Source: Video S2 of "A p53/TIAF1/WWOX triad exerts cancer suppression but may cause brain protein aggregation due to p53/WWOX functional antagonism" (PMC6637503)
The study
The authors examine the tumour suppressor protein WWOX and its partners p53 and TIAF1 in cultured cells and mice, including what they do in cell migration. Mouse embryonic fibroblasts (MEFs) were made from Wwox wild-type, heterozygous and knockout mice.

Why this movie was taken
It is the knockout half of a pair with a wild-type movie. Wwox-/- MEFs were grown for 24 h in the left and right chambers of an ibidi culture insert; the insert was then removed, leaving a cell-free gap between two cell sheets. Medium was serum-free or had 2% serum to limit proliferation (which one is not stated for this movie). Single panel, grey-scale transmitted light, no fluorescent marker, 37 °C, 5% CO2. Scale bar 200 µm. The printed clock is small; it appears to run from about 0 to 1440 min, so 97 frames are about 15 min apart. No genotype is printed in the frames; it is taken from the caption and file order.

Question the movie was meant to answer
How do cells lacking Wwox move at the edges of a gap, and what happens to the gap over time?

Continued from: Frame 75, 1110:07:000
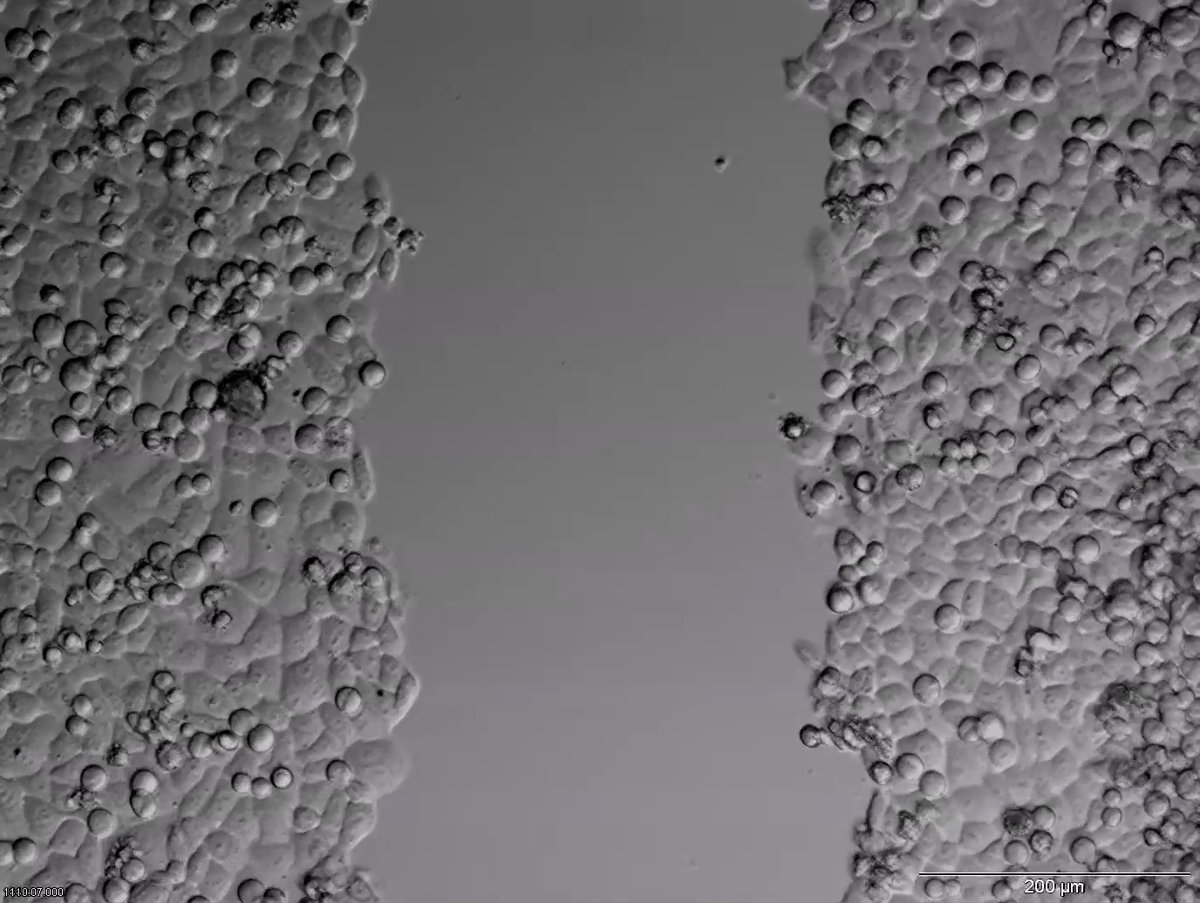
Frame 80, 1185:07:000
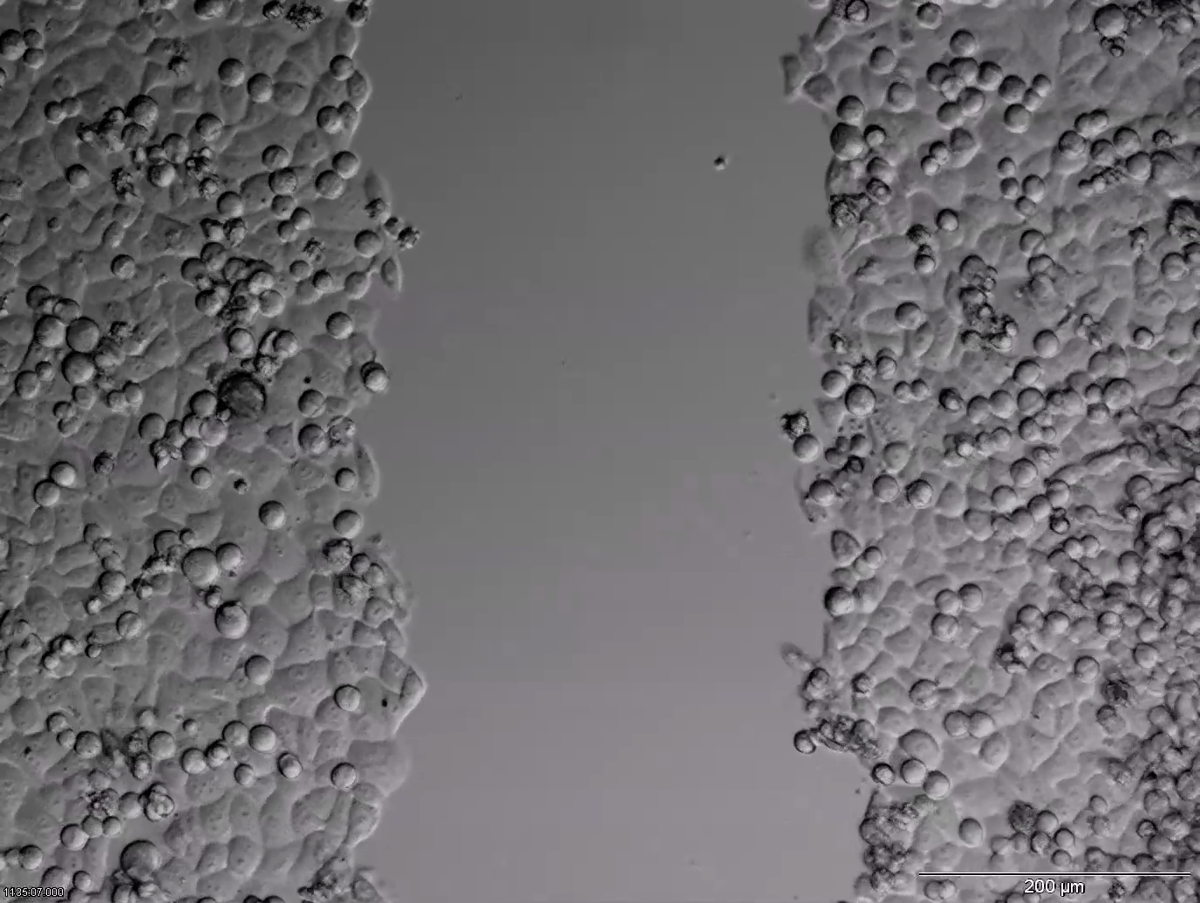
The knockout cells continue to lose grip at the ragged front, so their numbers there do not translate into gap closure. The flat cell beside the dead leader keeps its margin for about 45 minutes, then rounds within about 15 and stays spherical. Mitotic entry or failing adhesion would both do this, and both would withdraw its lamellipodium. The front cell that rounded earlier remains undivided for the whole 75 minutes; a delayed mitosis is possible, but lasting adhesion loss is now more plausible. Just behind them, the small refractile sphere left by a cell that blebbed earlier is drawn out within about 15 minutes into dark strands, then breaks up. This looks like the end stage of that death rather than a new one.

Further into that sheet, two spheres appear beside an existing one within about 30 minutes, by rounding or division, and all three remain round. The deepest cells look more piled up and ridged, so they seem to crowd together rather than feed forward movement. The left front stays joined; its foremost cell gains about 4–5 µm.

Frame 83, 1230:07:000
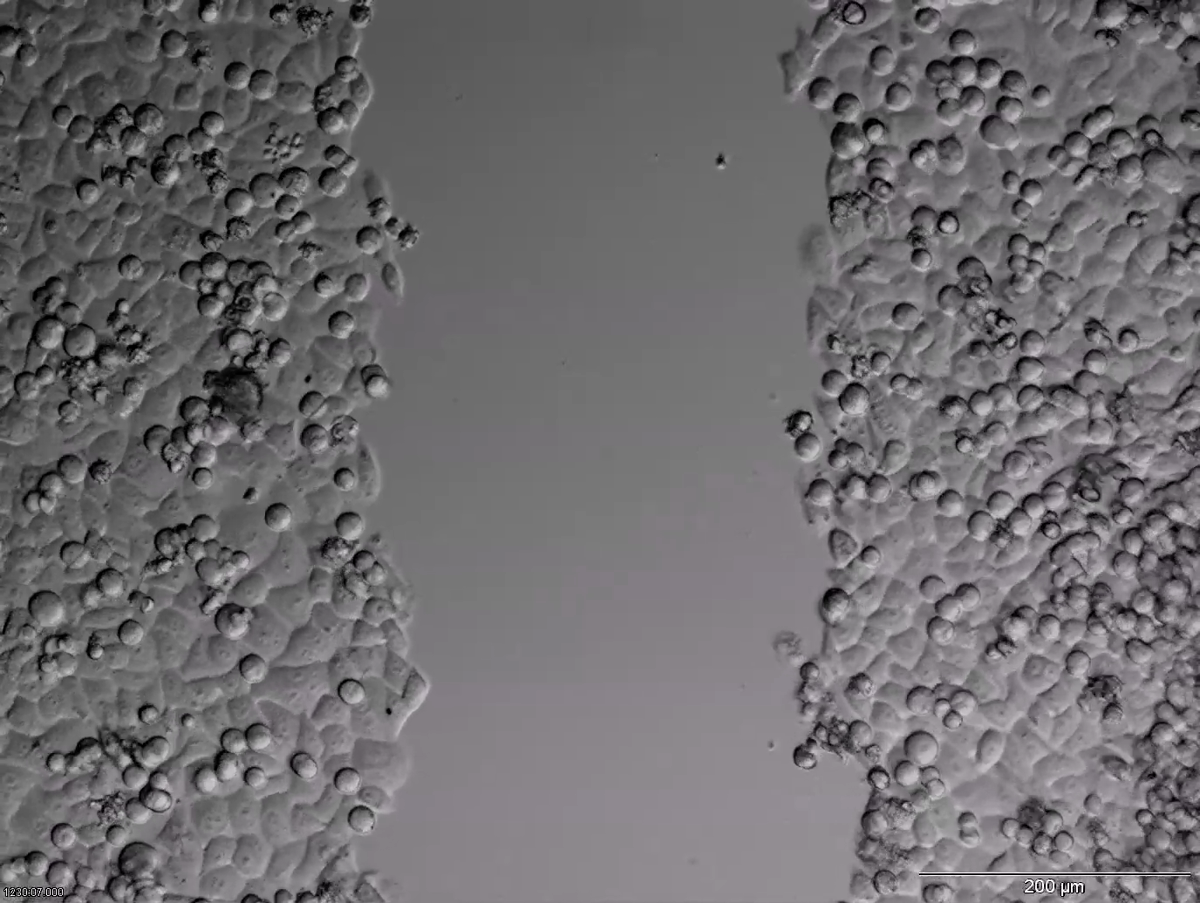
The knockout cells keep dividing, but rounding and death use up cells inside both sheets and neither front gains more than about 3–4 µm. Behind the ragged front, one of three spheres gives way to two, and one cell of a nearby pair does the same, probably two divisions. A domed cell beside them becomes a smooth sphere within about 15 minutes, consistent with mitotic entry. Flat cells high on the ragged front and low on the left front also round up, withdrawing two potential protruding cells.

Several deaths are rapid. In the left sheet, a round cell scatters into small spheres within the last 15 minutes, resembling apoptotic bodies, while a large sphere collapses into a lumpy cluster. The swollen dark body there loses its smooth outline, probably as its membrane fails in late necrosis.

Deep in the ragged sheet, a ridge crumples into a dark folded mass and more separate round cells become visible, so my crowding interpretation now seems incomplete: loss of adhesion probably contributes.

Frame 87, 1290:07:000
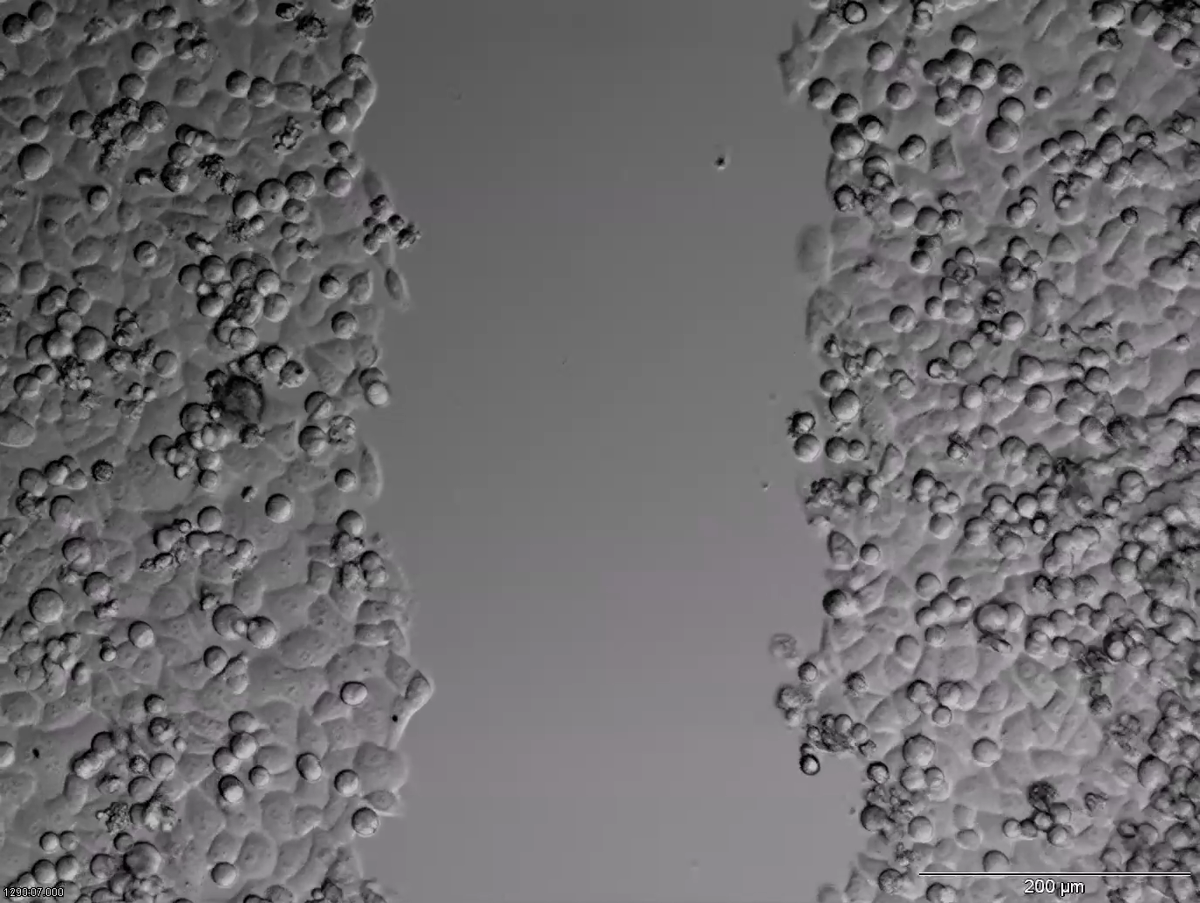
The knockout cells keep dividing and dying beside an open gap, and neither front turns this activity into closure: each gains only 1–2 µm, and the gap remains roughly 300 µm wide. One cell does better. High on the left margin, a spindle-shaped edge cell creeps about 7 µm in the hour behind a thin leading rim, still tied by a tail to a dead cluster. It moves mainly along the margin, so a motile, polarised cell here adds little to closure.

At the ragged front, a smooth round cell becomes a blebbed cluster within about 15 minutes, probably apoptosis after its broad grip was lost. Lower down, a swollen granular body shifts about 10 µm outward without a lamellipodium, so dead or weakly held material is moving passively.

Deeper in that sheet, a sphere with a central bar gives way to smaller, clustered cells, fitting metaphase followed by division. A teardrop-shaped flat cell rounds in the last 15 minutes, perhaps entering mitosis, while a dark blebbed body breaks up and disperses.

In the left sheet, the fragments of the scattered cell stay clustered, so neighbours have not visibly cleared them. The large dark body regains a smooth outline, weakening my claim that its membrane had failed.

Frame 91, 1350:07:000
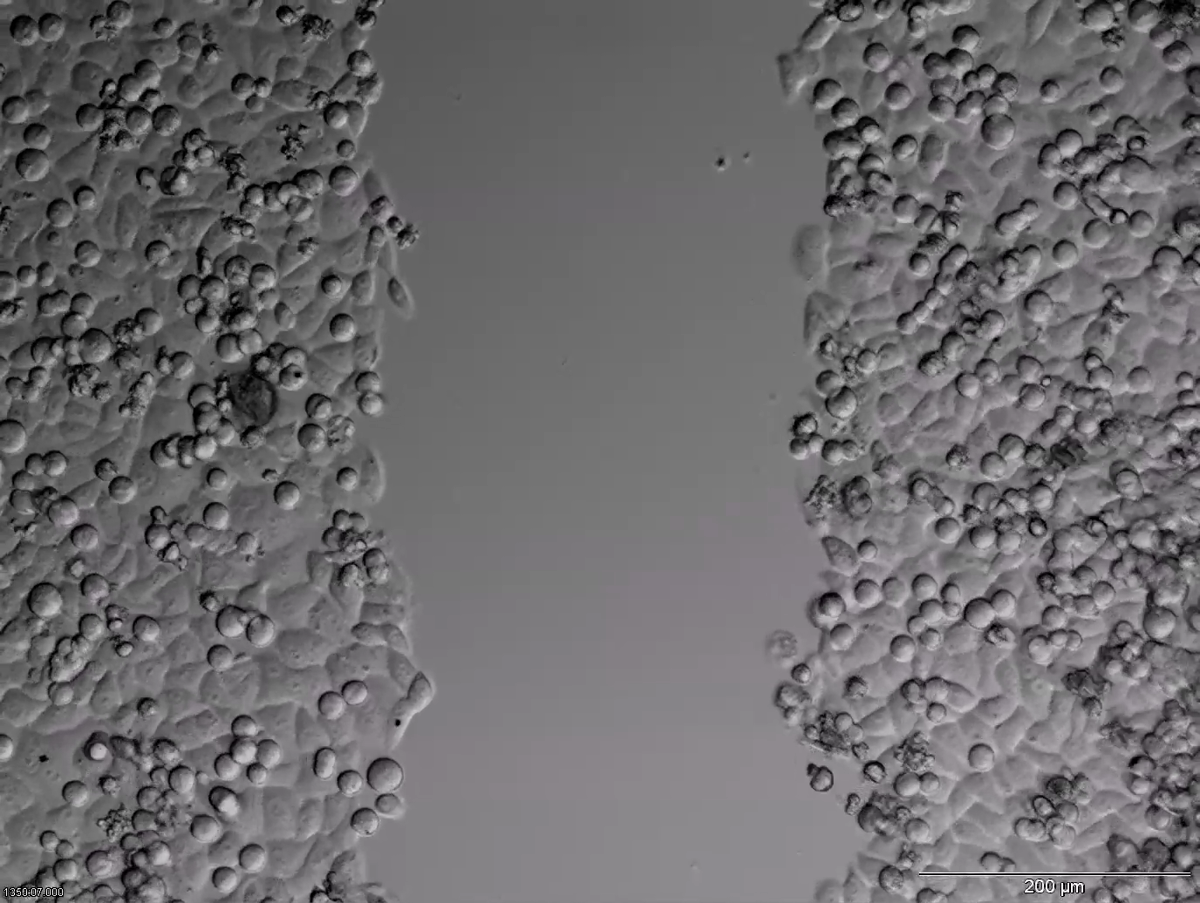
The knockout cells keep withdrawing from the substrate at both fronts, so the gap stays about 300 µm wide. Low on the left front, a flat edge cell becomes a large smooth sphere within about 15 minutes and is still undivided 45 minutes later. Behind the ragged front, two or three flat cells also round up over the last 15–30 minutes. Mitotic entry or failing adhesion could explain both.

Other rounded cells resolve: one sphere at the ragged edge gives way to two smaller cells, probably a division, while a large sphere further back becomes a blebbed cluster within about 15 minutes and stays that way, consistent with apoptosis. Another cell deeper in crumples into a dark mass at a similar pace.

In the left sheet, several round cells and the large dark body shift about 5–10 µm toward the gap, but the foremost edge cells gain 5 µm or less. Interior movement is therefore not passed on to the front; probably loosely held cells ride over the attached layer.

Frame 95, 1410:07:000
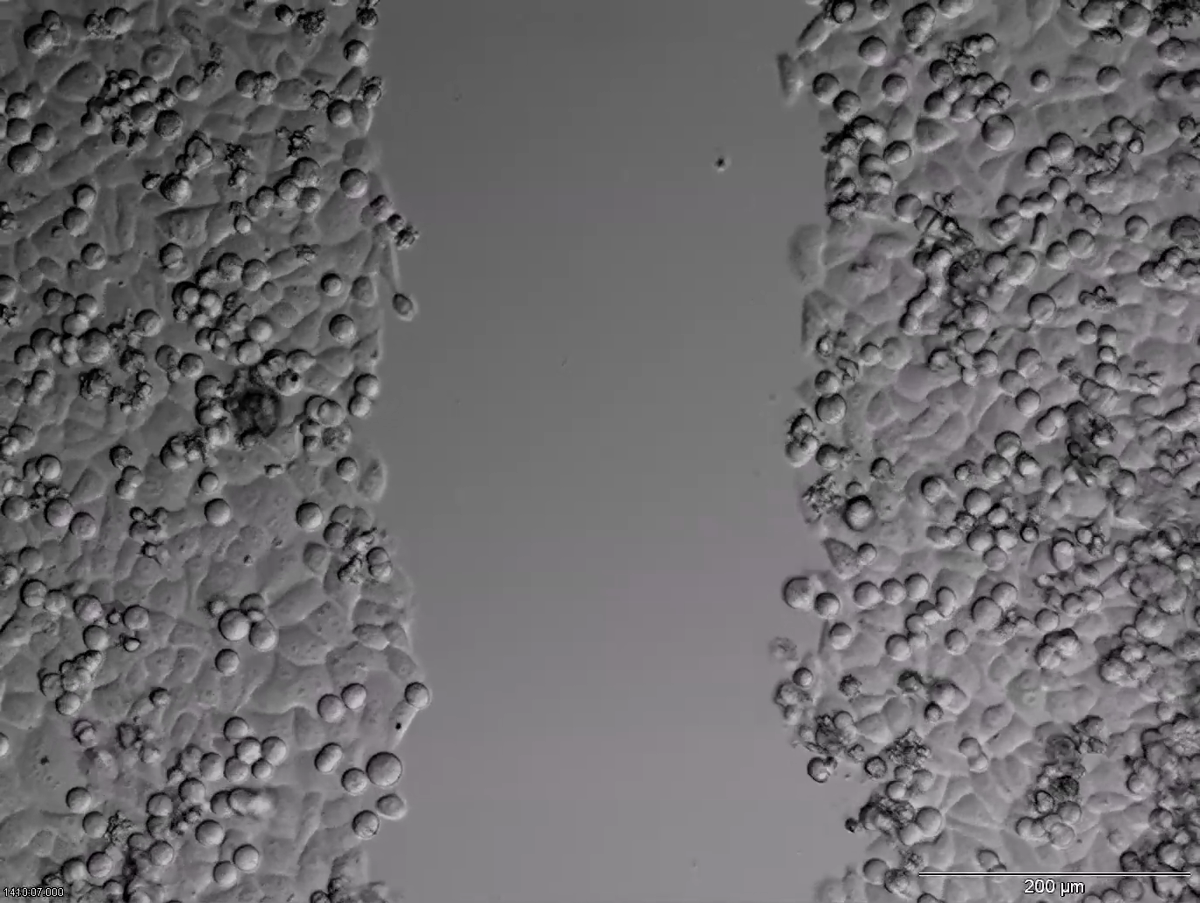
The knockout cells that lead the left front now also lose their grip, so after 23.5 hours the gap is still about 300 µm wide. The foremost cell draws its tapered body into a sphere, leaving a stalk attached to the sheet. Higher up, a spindle-shaped edge cell rounds and shifts about 10 µm along the margin on a thin tail. Both probably fail to hold their adhesions against their own contraction, although mitotic rounding remains possible.

At the ragged front, a large round cell bulges beyond an existing sphere within about 15 minutes and settles roughly 20 µm outward. It forms no lamellipodium, so unequal division or a hidden cell slipping free fits better than migration. A damaged cell nearby becomes a smooth, dark sphere within 30 minutes, suggesting secondary necrosis.

Deeper in that sheet, dark dead masses stretch and slide over flat cells that stay attached, supporting passive movement on top. The large dark body in the left sheet again loses its smooth outline.

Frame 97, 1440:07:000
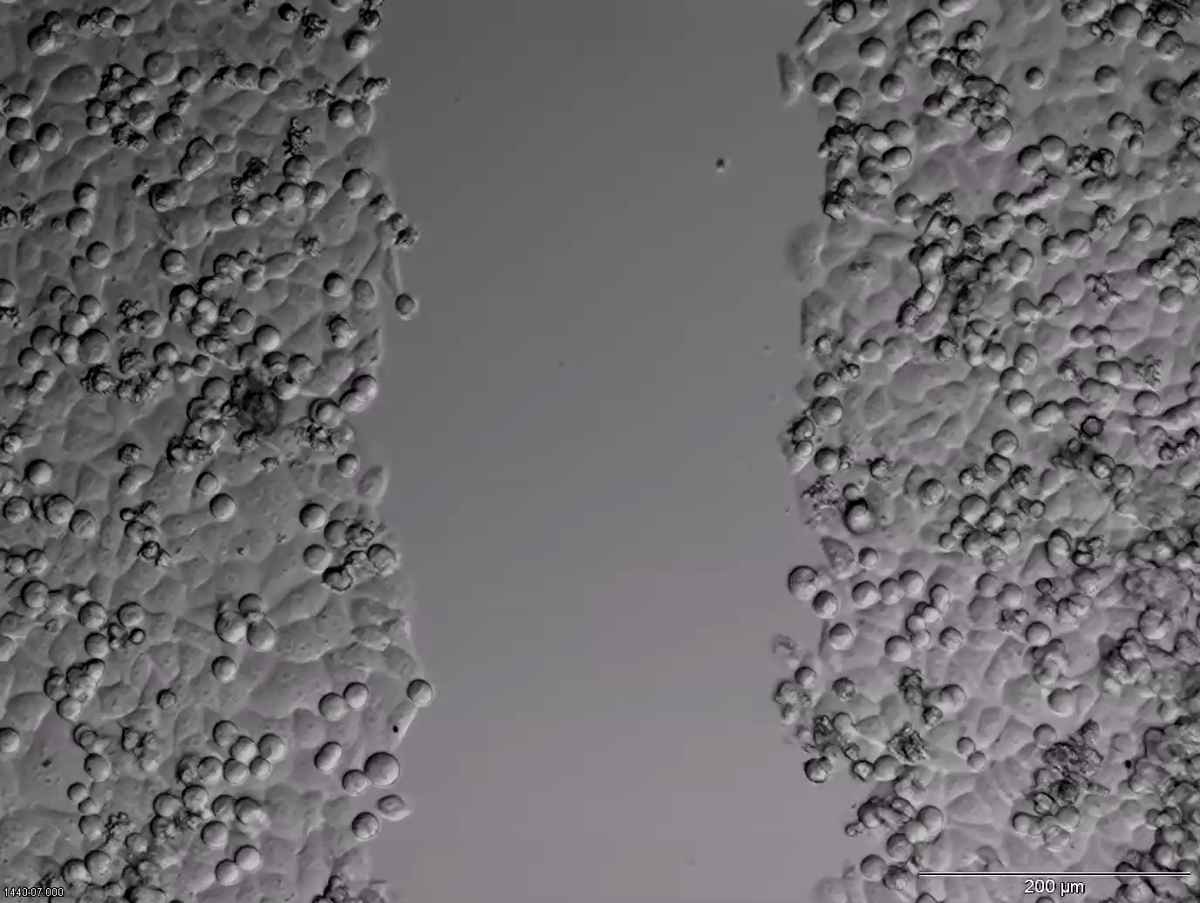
The Wwox knockout cells end the 24-hour recording with the gap about 285 µm wide, against about 400 µm at the start. No front gains visibly in this last half hour. The two left-edge cells that rounded remain spheres on their stalk and tail, so neither has divided or respread; mitosis is still possible. Just below, an oval edge cell becomes more pointed, perhaps regaining a little grip. At the ragged front, flat cells keep their margins, while the sphere that moved outward slips back about 5–7 µm, supporting passive movement.

Behind that front, at least one smooth round cell becomes blebbed within 30 minutes, consistent with apoptosis, and a dark mass breaks up around rounded bodies.

Across the movie, some cells could protrude, adhere and divide, but persistent rounding and death accompanied slow advance. Slowness itself is not a sign of Wwox loss: in the paired wild-type movie the gap narrows only about 40 µm in a similar time, against about 110 µm here. That pair started less crowded and with a wider gap, and serum is not stated, so the faster knockout advance cannot be credited to Wwox loss on this evidence alone.

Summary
Wwox-/- fibroblasts begin as two crowded sheets about 400 µm apart. A free edge should make them polarise, pushing out actin-driven lamellipodia, gripping the substrate and pulling the body forward, and here they do so slowly. In the first hour the sheet behind the ragged front slides about 9 µm toward the gap, and by 165 min it has nearly closed a hole there. The gap narrows to about 375 µm at 165 min, 350 µm at 450 min, 305 µm at 990 min and 285 µm at 1440 min. The straight front gains about 62 µm and the ragged front about 50 µm; the straight front takes its lead in the first 165 min, and afterwards the two advance equally. Both move mostly as joined rows. The ragged front's leader is still creeping forward when it collapses at about 540 min, probably by apoptosis, but its neighbours move up past its original position.

Cells meanwhile round up throughout both sheets. Some divide and respread (630–705 min), some bleb and break up, and many stay round. From about 1050 min several edge cells also round, withdrawing their grip on the substrate. Round cells and dead masses then move mostly as passive cargo.

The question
The movie shows how knockout edge cells move, but not why. They mostly advance as joined, flattened cells behind thin margins, about 4.7 µm/h for both edges together, and the gap narrows by a little over a quarter without closing. No living cell was seen to migrate alone across the gap. The exceptions are small: one edge division at about 630 min sets a daughter 15–20 µm out, where it respreads by about 885 min; a spindle cell creeps about 30 µm mainly along the left margin from 1110 to 1440 min; and a granular disc ahead of the ragged front tumbles like a remnant. In the paired wild-type movie the gap, wider at about 555 µm, narrows only about 40 µm in a similar time, so the slow advance here is not caused by Wwox loss. In other work, Wwox knockout fibroblasts also migrated faster than wild type in coculture, and many WWOX-deficient cells migrated individually (PMC8211909); these cells mostly did not. One pair of movies with different density and unstated serum cannot establish a genotype effect: replicates, matched density and cell tracking are needed.

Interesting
First, closure slows in stages. Both edges together gain about 8 µm/h until 165 min, 5 µm/h until 990 min and 3 µm/h afterwards. The slowing is clear, and edge rounding from about 1050 min accompanies it. Whether lost grip causes it, or crowding behind has simply been relieved, is not known. Tracking edge cells with a paxillin reporter, with and without a division block, would separate these.

Second, division and death run side by side. The sheets first flatten, then rounded cells and debris build up to 1440 min over a flat layer that persists; no such build-up was clear in the wild-type movie over a similar time. Late-passage Wwox-/- fibroblasts both proliferate and die more, with unstable genomes (PMC10613160), which would fit, but passage is not given. Long serum starvation kills wild-type fibroblasts more than knockout ones (PMC12897155), so starvation alone does not predict extra death here. Phospho-histone H3, caspase-3 and annexin V reporters, and Wwox re-expression at matched serum, would test it.

Third, a large dome with a plate-like bar at 780 min splits into three or four lobes between about 810 and 825 min and does not respread. Multipolar or failed division of a polyploid cell is possible, but blebbing death would look similar; my confidence is low. H2B-reporter imaging with centrosome staining would test it, and p53 activity could be followed in the same cells.

